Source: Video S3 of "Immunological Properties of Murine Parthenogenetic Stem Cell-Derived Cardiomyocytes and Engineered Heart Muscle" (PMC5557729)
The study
The authors examine immune-related properties of cardiomyocytes made from mouse parthenogenetic stem cells (pSCs), in culture and after grafting. For grafting, cardiac bodies (cell aggregates from pSCs of MHC type H2 d/d, treated with G418 to select cardiomyocytes through an αMHC-promoter neomycin-resistance gene) were placed under the kidney capsule of MHC-matched or MHC-mismatched mice without immunosuppression.

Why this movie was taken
It belongs to the follow-up of the grafts. Kidneys were harvested at set days and examined immediately under a stereomicroscope (Zeiss Lumar.V12). This one is from an MHC-mismatched C57BL/6J recipient (H2 b/b), 7 days after implantation. Single colour view by reflected light, with no fluorescent marker; the bright white patches are probably light reflections. The implant's position is not labelled in the frames. No clock or scale bar is printed; the frame interval is not stated, and many of the 823 frames are duplicates.

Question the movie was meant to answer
Is there any contractile activity in the explanted kidney carrying the graft, and if so, where and with what time pattern?

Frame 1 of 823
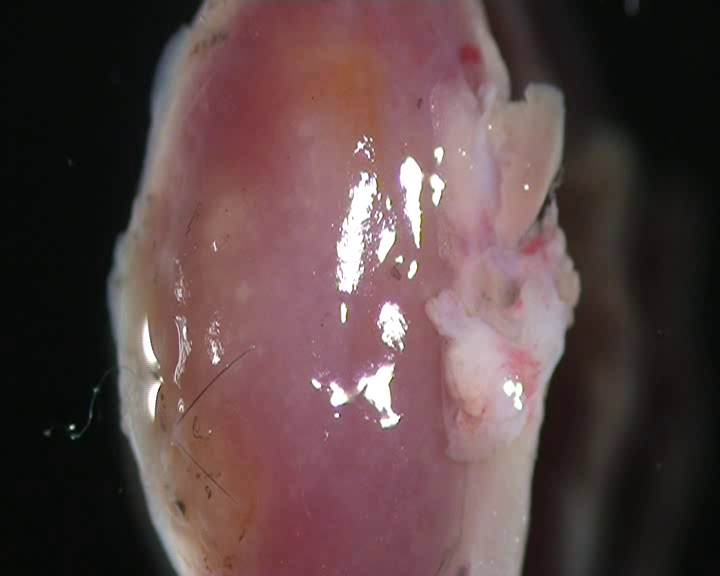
This freshly explanted mouse kidney carries cardiac bodies placed under its capsule seven days earlier. The capsule is a thin collagenous sheet over a richly vascularised cortex, and grafts in this pocket are known to survive first by diffusion and then on host vessels that grow in. The implanted cells were selected with G418, which spares cells whose αMHC promoter drives the resistance gene, so the graft should be mostly cardiomyocytes. Such immature cardiomyocytes typically fire spontaneously: each action potential admits calcium, sarcomeres shorten, and gap junctions spread the beat through the aggregate. Kidney parenchyma has no comparable beat, and heart-driven pulsation ended at explantation, so local rhythmic twitching would point to living graft muscle. The renal pelvis and ureter can contract too, but near the hilum and usually more slowly.

The host is MHC-mismatched and not immunosuppressed, so its T cells could be attacking the graft; beating would mean that some muscle still works at day 7.

Here the capsule looks moist and smooth over a cortex unevenly filled with residual blood, with pale, lobulated tissue, probably hilar fat and cut vessels, along one edge. Paler cortical patches could mark the implant or just drained tissue. One frame cannot show contraction, but glints on the wet capsule should shift with small movements beneath it.

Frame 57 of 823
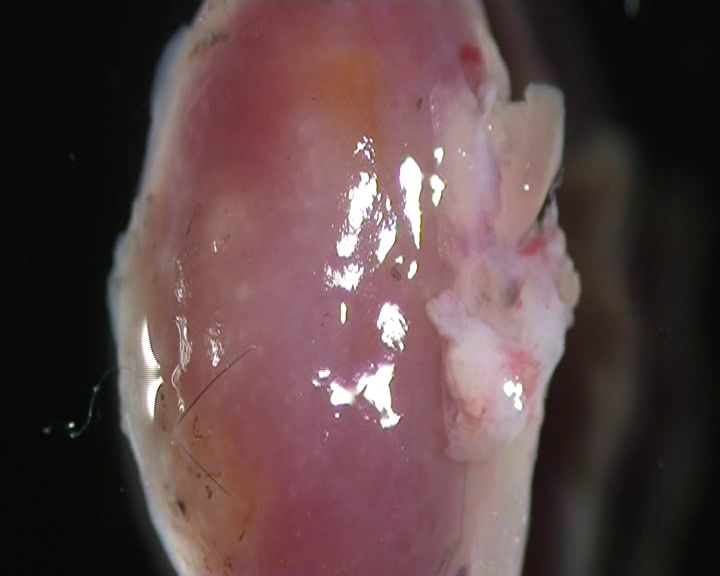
Something beneath the capsule has just pulled on it, and graft cardiomyocytes shortening together are the likeliest source. The mid-cortex surface keeps nearly the same contour until about frame 53. It then dimples or tilts within about four frames, because the long reflection there breaks into pieces and its lower end is displaced sideways by the current frame.

The lateral margin has its own, earlier activity. The thin reflection there narrows and shifts briefly near frame 9, while the mid-cortex is still, and again near frame 51, about seven frames before the mid-cortex pull. That suggests two contracting sites, with the marginal one firing first this time. A spread of excitation between coupled cells would give such a delay, but one instance could also be coincidence.

The hilar tissue and the hair on the surface move very little, which argues against the whole organ or the stage shifting. A slope change on a wet surface greatly magnifies small movements, so force cannot be read here. Contraction of the renal pelvis or a spreading fluid film remains possible. Relaxation to the earlier contour, then repetition, would strengthen the case for beating graft muscle.

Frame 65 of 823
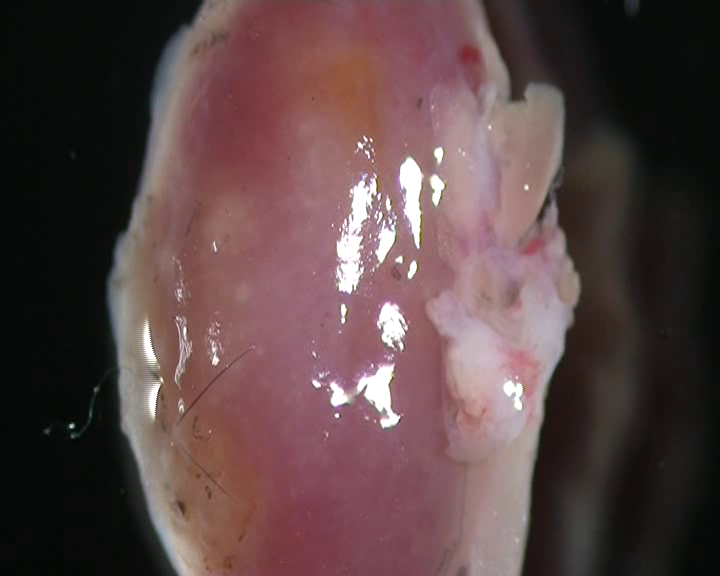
The tissue beneath the capsule is now letting go, as expected if graft cardiomyocytes are relaxing after a shared twitch. The mid-cortex surface comes back in steps: its displaced lower reflection first swings back into line, then rejoins the pieces above as one long band, close to its form before the pull. The hilar tissue and surface hair again stay put, so the movement remains local.

This reversal weakens the idea of a spreading fluid film, which would be unlikely to restore the earlier pattern. In cardiomyocytes generally, relaxation follows when SERCA returns calcium to the sarcoplasmic reticulum and the sodium-calcium exchanger exports the rest, releasing the cross-bridges; here the stretched capsule and cortex probably add elastic recoil. The reflections along the lateral margin change as well and still have comb-like edges, so that side may not have settled. One pull and release does not establish a rhythm, and renal pelvic contraction is not excluded.

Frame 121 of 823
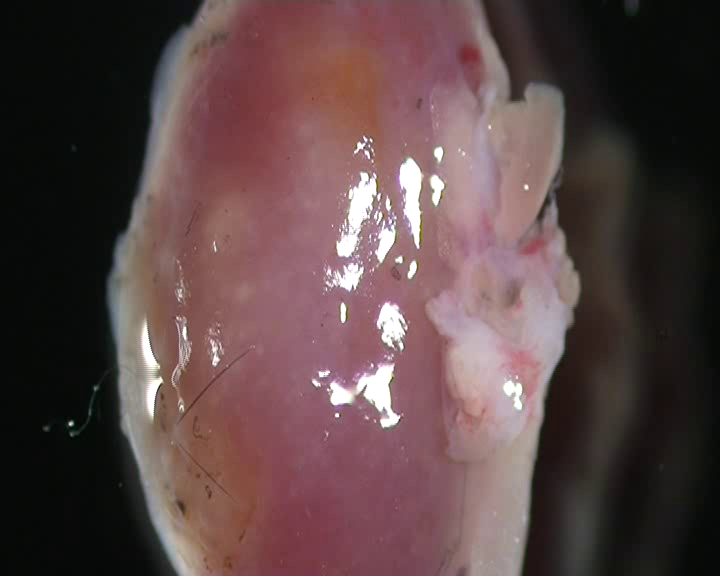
The mid-cortex tissue has contracted a second time after a clear rest, which is what a spontaneously beating cardiomyocyte graft would do. It keeps its relaxed contour until about frame 117, then dimples within four frames as the long reflection splits and its lower end shifts sideways much as in the first pull.

The lateral margin does not simply rest in between. Near frame 89 its thin reflection twitches and recovers within about eight frames, while the mid-cortex stays undimpled. This marginal twitch comes about 38 frames after the previous one, so the margin seems to fire more often than the mid-cortex and is not merely being tugged by it. Two groups of cardiomyocytes with separate pacemakers would do this, as would one group whose excitation reaches the other only part of the time.

Shortening and release take up only a small part of each cycle. During such rests, immature cardiomyocytes generally depolarise slowly, through pacemaker current and calcium leak, until one group fires and gap junctions recruit its neighbours; that is probably happening here. The repeat makes a drifting fluid film unlikely. Pelvic peristalsis remains possible, though the hilum hardly moves.

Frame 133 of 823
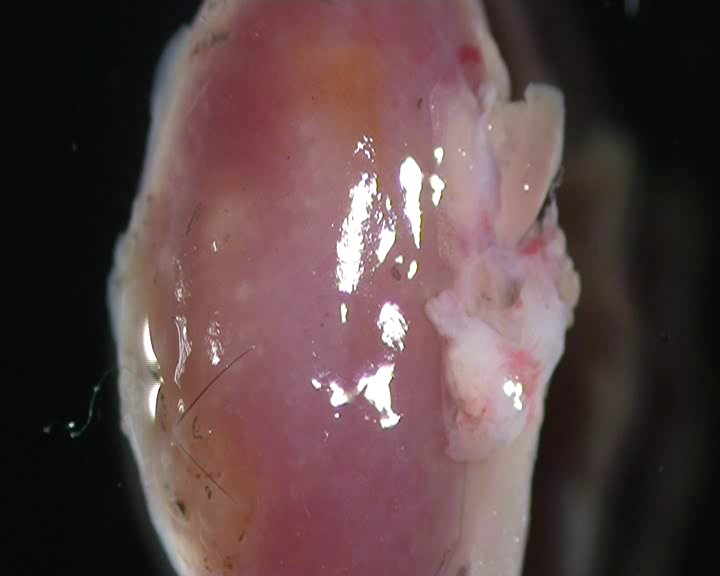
The mid-cortex tissue completes its second twitch and relaxes, and the cortex above it returns to its resting shape. The dimple holds briefly, then most of the recovery comes quickly as the displaced lower reflection swings back into line. The pieces merge more gradually into the long band seen after the first twitch. This early drop with a slower tail is what falling cytosolic calcium and detaching cross-bridges would give, with the stretched capsule and cortex probably damping the end.

The lateral margin's own twitch comes late this time: it peaks near frame 125, as the mid-cortex is already letting go, and is over by about 133. In the first beat the margin moved before the mid-cortex, so the order has reversed. A margin dragged passively by the mid-cortex would keep a fixed order, so two excitable cell groups that can each fire first are more likely.

Both mid-cortex releases retrace the same path, so the same muscle is probably pulling in the same direction each time. If this is graft muscle, beating at day 7 shows surviving function, not tolerance: in mice, unsuppressed allogeneic iPSC-cardiomyocyte grafts placed under the skin dwindled over 14 days (PMC6538147).

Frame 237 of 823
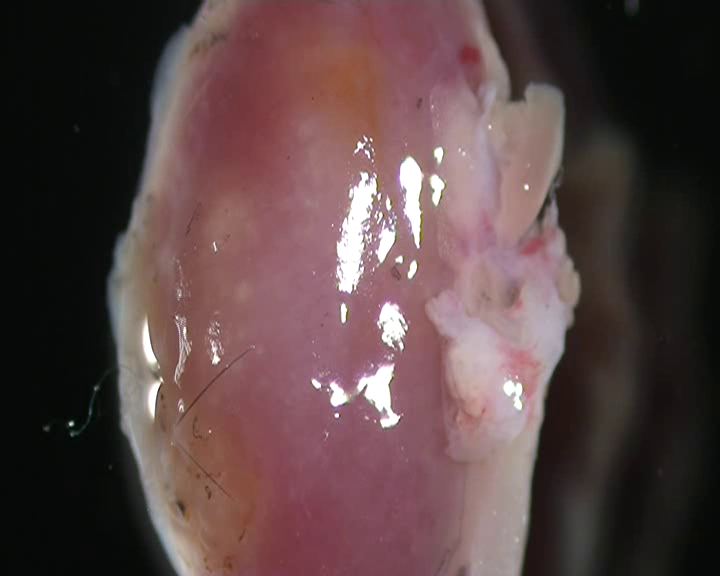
The contracting tissue keeps beating through this interval, at two places and two rates. The mid-cortex makes one full pull: it starts near frame 206, is fully dimpled at 209 with the lower reflection broken away and shifted sideways, and is relaxed again by about 221. That is some 86 frames after the pull near 123, against about 66 between the first two, so the mid-cortex spacing is uneven.

The lateral margin twitches near frames 165 and 203, about 38 frames apart, and is starting again at the current frame, where its thin reflection is combed while the mid-cortex is undimpled. The twitch near 165 stays at the margin. The one near 203 is followed about seven frames later by the mid-cortex pull, as in the first beat.

The mid-cortex therefore pulls with roughly every second marginal twitch. In coupled cardiomyocytes, such a pattern can arise when a faster pacemaker drives slower or refractory cells through a weak connection; here that is a guess from movement alone. During the mid-cortex pull, the lower lateral cortex slides slightly toward it while the hilum hardly moves. Full return to the same contour argues against contracture.

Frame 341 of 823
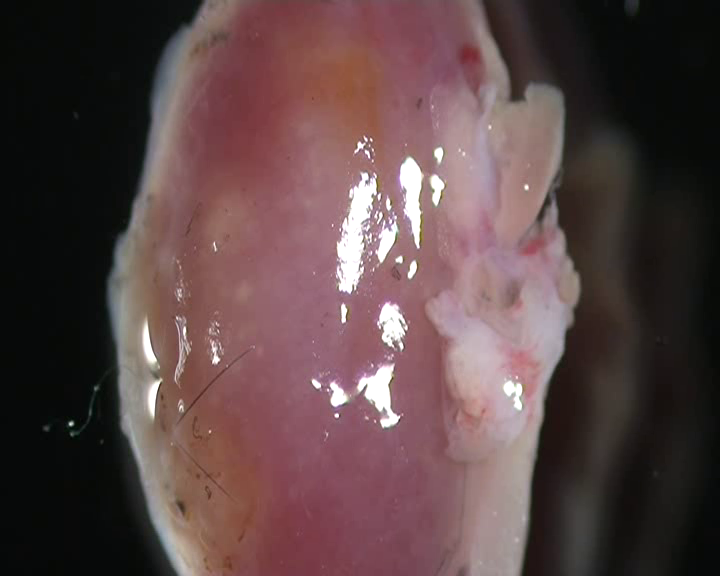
The contracting tissue beats again in full, and this time the mid-cortex leads. Its long reflection begins to split near frame 263, is broken and displaced sideways by 267, and is rejoining by 273 as the muscle relaxes. The pull comes only about 58 frames after the one at 209.

The lateral margin twitches near frames 241, 275 and 309, spaced about 34 frames. The first and last occur while the mid-cortex is still. The middle one starts about ten frames after the mid-cortex pull, and the tissue at the lower end of the margin bends in between, near 271–273. The order is mid-cortex, lower margin, then margin, the opposite of the beat near 209.

A sequence that can run either way suggests that excitation travels between the two sites, with whichever group fires first starting the other. Passive tugging would not explain a marginal twitch that begins when the mid-cortex is already relaxing. Stretch could also be the signal: separate cardiac spheroids can synchronise through mechanical contact alone (PMC8313529). The surface is at its resting contour at the end, with no contracture, and the hilum hardly moves.

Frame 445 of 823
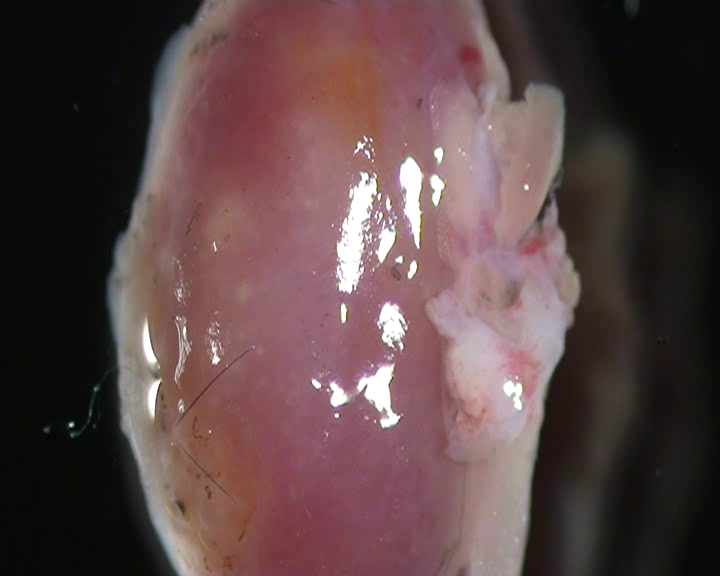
The contracting tissue makes two full mid-cortex beats in this interval, one started from each side. Near frame 352 the lateral margin shortens first; about seven frames later the mid-cortex dimples, reaching its peak at 361 with the long reflection broken and its lower end displaced. Near frame 419 the mid-cortex pulls first, peaks at 423, and the margin twitches only from about 427 as the mid-cortex relaxes. Between them, near 395, the margin twitches alone.

The two pulls are about 62 frames apart, and the first comes about 94 frames after the pull at 267. The alternation of long and short gaps fits the change of leader: when the mid-cortex fires on its own it comes early, and when it waits for the margin it comes late. The marginal twitches are more even, at 355, 395 and 429.

The mid-cortex again pulls with every second marginal twitch, which would fit two cell groups joined by a weak link, probably graft cardiomyocytes. Neither beat is weaker than before, and the surface returns to the same contour each time, so the muscle still relaxes fully. The hilum hardly moves.

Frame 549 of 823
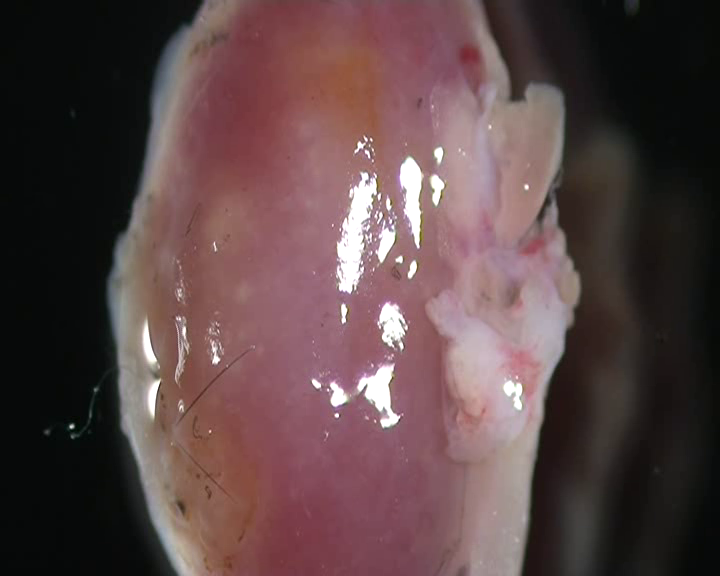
The contracting tissue twitches once in the mid-cortex and three times at the lateral margin. The marginal twitches peak near frames 465, 509 and 547. The one at 509 is followed about seven frames later by a full mid-cortex pull, in which the long reflection splits at 513 and its lower end is displaced by 515, with the lower margin bending at the same moment. The surface is close to its resting contour by about 525.

The twitches near 465 and 547 leave the mid-cortex undimpled, so the mid-cortex again follows only every second one. It pulls about 92 frames after the beat at 423. The whole sequence repeats the earlier margin-first beats closely, with the same delay and the same deformation, so the same muscle is probably excited by the same route.

That repeatability favours coupled graft cardiomyocytes over pelvic peristalsis, which in the mouse starts in the proximal pelvis and spreads toward the ureter (PMC9614935); here the movement lies over the cortex and the hilum hardly shifts. Nothing shows slowing, since the marginal interval stays near 40 frames.

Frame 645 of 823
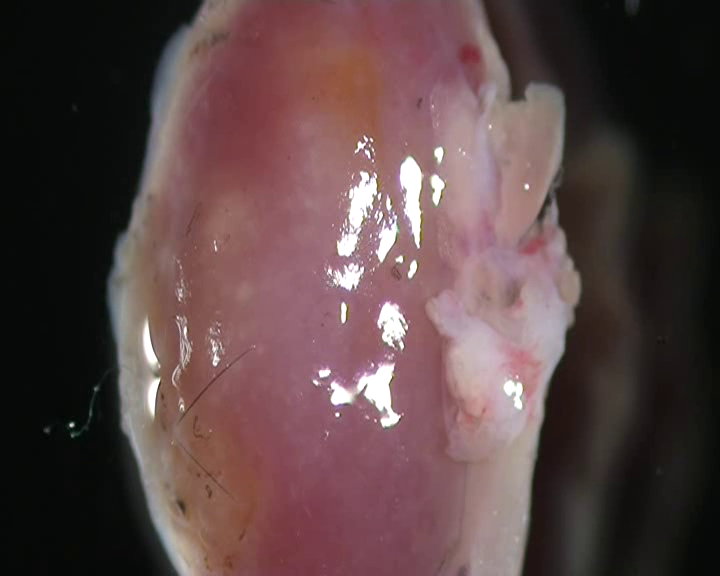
The contracting tissue pulls twice in the mid-cortex here, and the second pull comes unusually soon. The first peaks near frame 597, about 82 frames after the beat at 515; the second, caught at its peak in the current frame, comes only 48 frames later. Both are full dimples with the lower reflection broken away and shifted sideways, and the surface is back near its resting contour in between.

Each pull follows a marginal twitch, near 589 and 637, by about seven or eight frames. The mid-cortex has therefore followed two marginal twitches in a row, where until now it took only every second one. Those two marginal twitches are 48 frames apart, longer than any previous marginal gap. The simplest reading is that the longer pause gave the mid-cortex cells, or the link to them, time to recover excitability, so the second excitation also got through. That is inferred from movement, since no voltage or calcium is recorded.

The early beat is therefore probably not a random extra beat of the mid-cortex but a conducted one. The matching dimple and the nearly still hilum favour the same graft muscle contracting, though pelvic contraction is not strictly excluded.

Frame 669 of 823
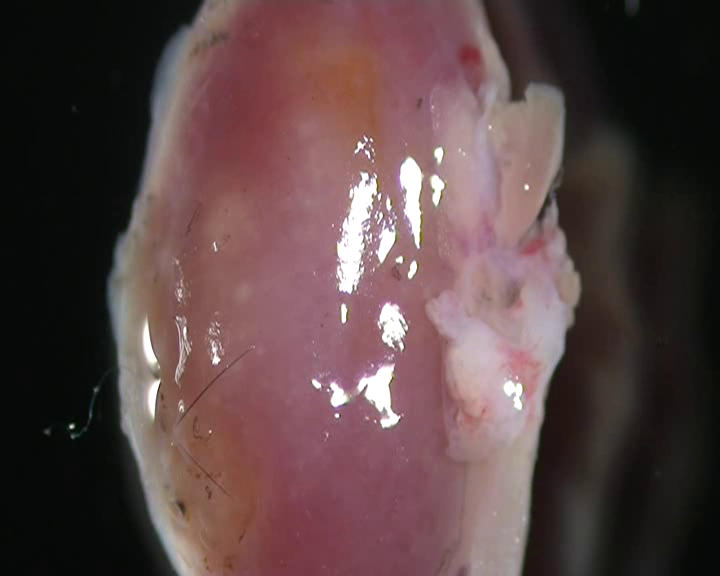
The mid-cortex tissue lets go of the early beat caught at frame 645 and relaxes fully, so the short preceding pause did not leave it partly contracted. Most of the release comes first: the displaced lower mid-cortex reflection swings back into line by frame 649 and rejoins the band by 653. Only slight settling follows, and the surface then rests from about 657 to the current frame. Recoil starting at once supports frame 645 being at peak shortening.

The lateral margin had already finished its own twitch before this pull peaked. What moves there now is the hooked lower end of the thin reflection, which straightens over the same frames as the mid-cortex releases, so that end probably follows the mid-cortex pull. This is unlike the beat at 133, when the margin's own twitch came last.

Complete relaxation after a closely spaced beat suggests that the cells, probably graft cardiomyocytes, still clear calcium effectively. Neither site twitches again in this short rest. Slight drifts of the whole view, hilum included, are not local contraction.

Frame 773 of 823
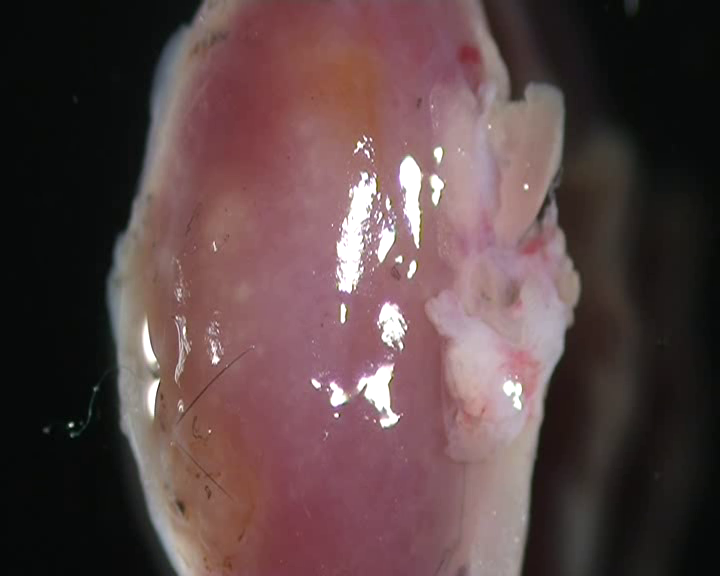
The contracting tissue makes another full mid-cortex beat in this interval, about 64 frames after the one at 645. The long reflection splits near frame 707, is displaced sideways at 709 and rejoins by about 717, and the surface then rests. So the early beat set off neither a fast run nor contracture.

The lateral margin twitches near frames 677, 713 and 749, about 36 frames apart. The twitches at 677 and 749 leave the mid-cortex still. At 709 the mid-cortex leads, and the margin's own twitch begins about four frames later, as in the beats near 123, 267 and 423. The mid-cortex has returned to pulling with every second marginal twitch after taking two in a row.

The 36-frame marginal gap before the pair at 709–713 is slightly short, as if the mid-cortex beat had brought the marginal twitch forward; this would fit conduction from mid-cortex to margin, but the difference is small. In the current frame, the slight displacement of the reflections is shared by the hilum, so it is a shift of the view and not a weak beat. The muscle, probably graft cardiomyocytes, spends most of its time relaxed.

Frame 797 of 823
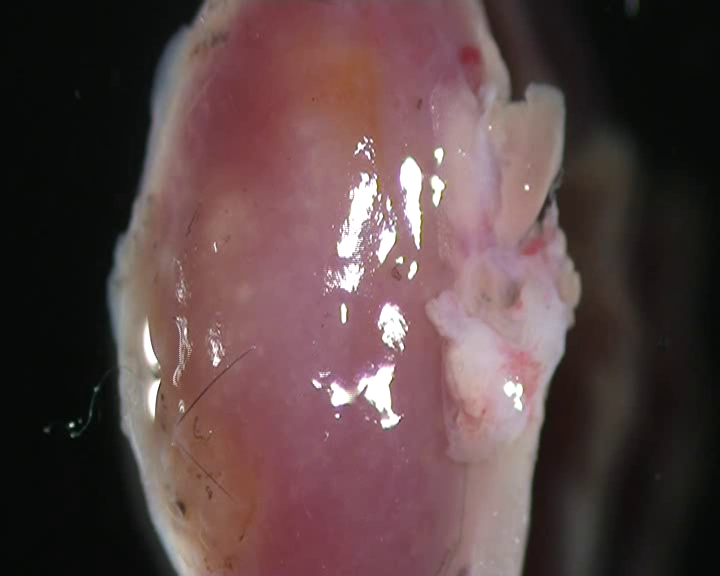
The contracting tissue starts another full beat from rest, and the lateral margin leads it. The margin's thin reflection twitches from about frame 789, peaking near 791, while the mid-cortex keeps its relaxed contour. About seven frames after the marginal onset the mid-cortex pulls, and at 797 the lower part of the long reflection has broken away and spread sideways, with combed edges there and at the lower margin. Shortening is probably still under way.

The delay matches the earlier margin-first beats, and the preceding marginal twitch near 749 had left the mid-cortex still, so it has again answered every second one. The pull comes about 90 frames after the beat at 709, one of the longer gaps, as usual when the margin leads.

The mid-cortex goes from rest to broken reflection within about four frames, faster than its release, as in cardiac muscle generally, where calcium-triggered calcium release activates sarcomeres faster than SERCA and the exchanger clear the calcium. If playback is near real time, this speed favours graft cardiomyocytes over the slower smooth muscle of the renal pelvis. The hilum shows no local pull.

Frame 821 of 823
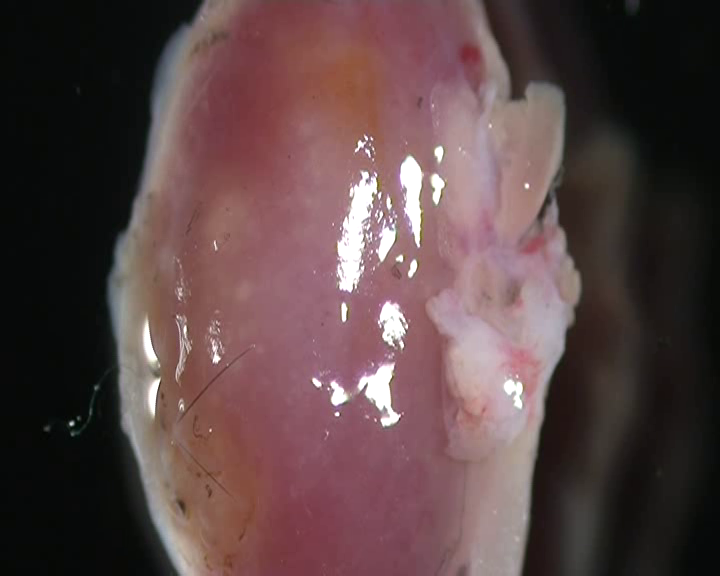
The mid-cortex tissue finishes its last recorded twitch and relaxes, so this beat is followed from rest to rest. The dimple peaks near frame 799, when combing is fading, so shortening was probably ending or briefly held. Most of the release comes by 805, as the lower mid-cortex reflection swings back and nearly rejoins the band. It is continuous by 809, and little local change follows. Pull is again faster than release, about four frames against about ten, as when calcium release outpaces calcium clearance.

The margin's own twitch was over before the mid-cortex peaked; only the hooked lower end of its reflection straightens now, in step with the mid-cortex release. The two sites are therefore not moved by one single pull, although the mid-cortex pull probably drags the lower margin.

The explant thus shows brief, repeated, local contractions at two linked sites: a fairly even marginal rhythm and a slower, less even mid-cortex one. Graft cardiomyocytes are the likeliest source, suggesting that some mismatched muscle still works at day 7; they are not identified directly, and rejection cannot be assessed here.

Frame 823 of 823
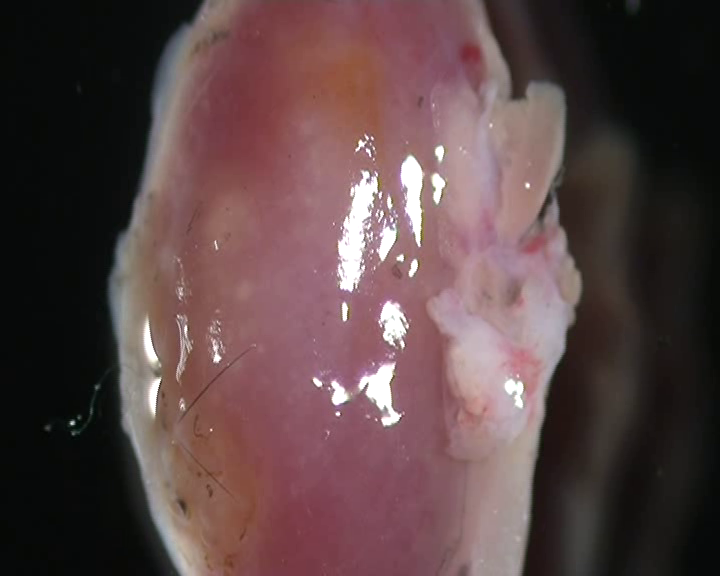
The contracting tissue stays relaxed to the end of the recording, and no new twitch begins. The mid-cortex reflection remains one continuous band without a dimple, and the reflections at the lateral margin keep their resting shape. The fine combing on several edges in the last frame also touches the hilar tissue, because the whole view shifts slightly here, by a similar amount in most regions, so it is not local shortening.

Only two frames are added, fewer than any recorded gap at either site, so this rest says nothing new about the rhythm. The last marginal twitch, near 791, and the last mid-cortex pull, near 799, are still recent enough that no further beat of either site would be overdue by its usual spacing. The tissue holds its contour after the last beat, as expected if the muscle, probably graft cardiomyocytes, is not left in contracture.

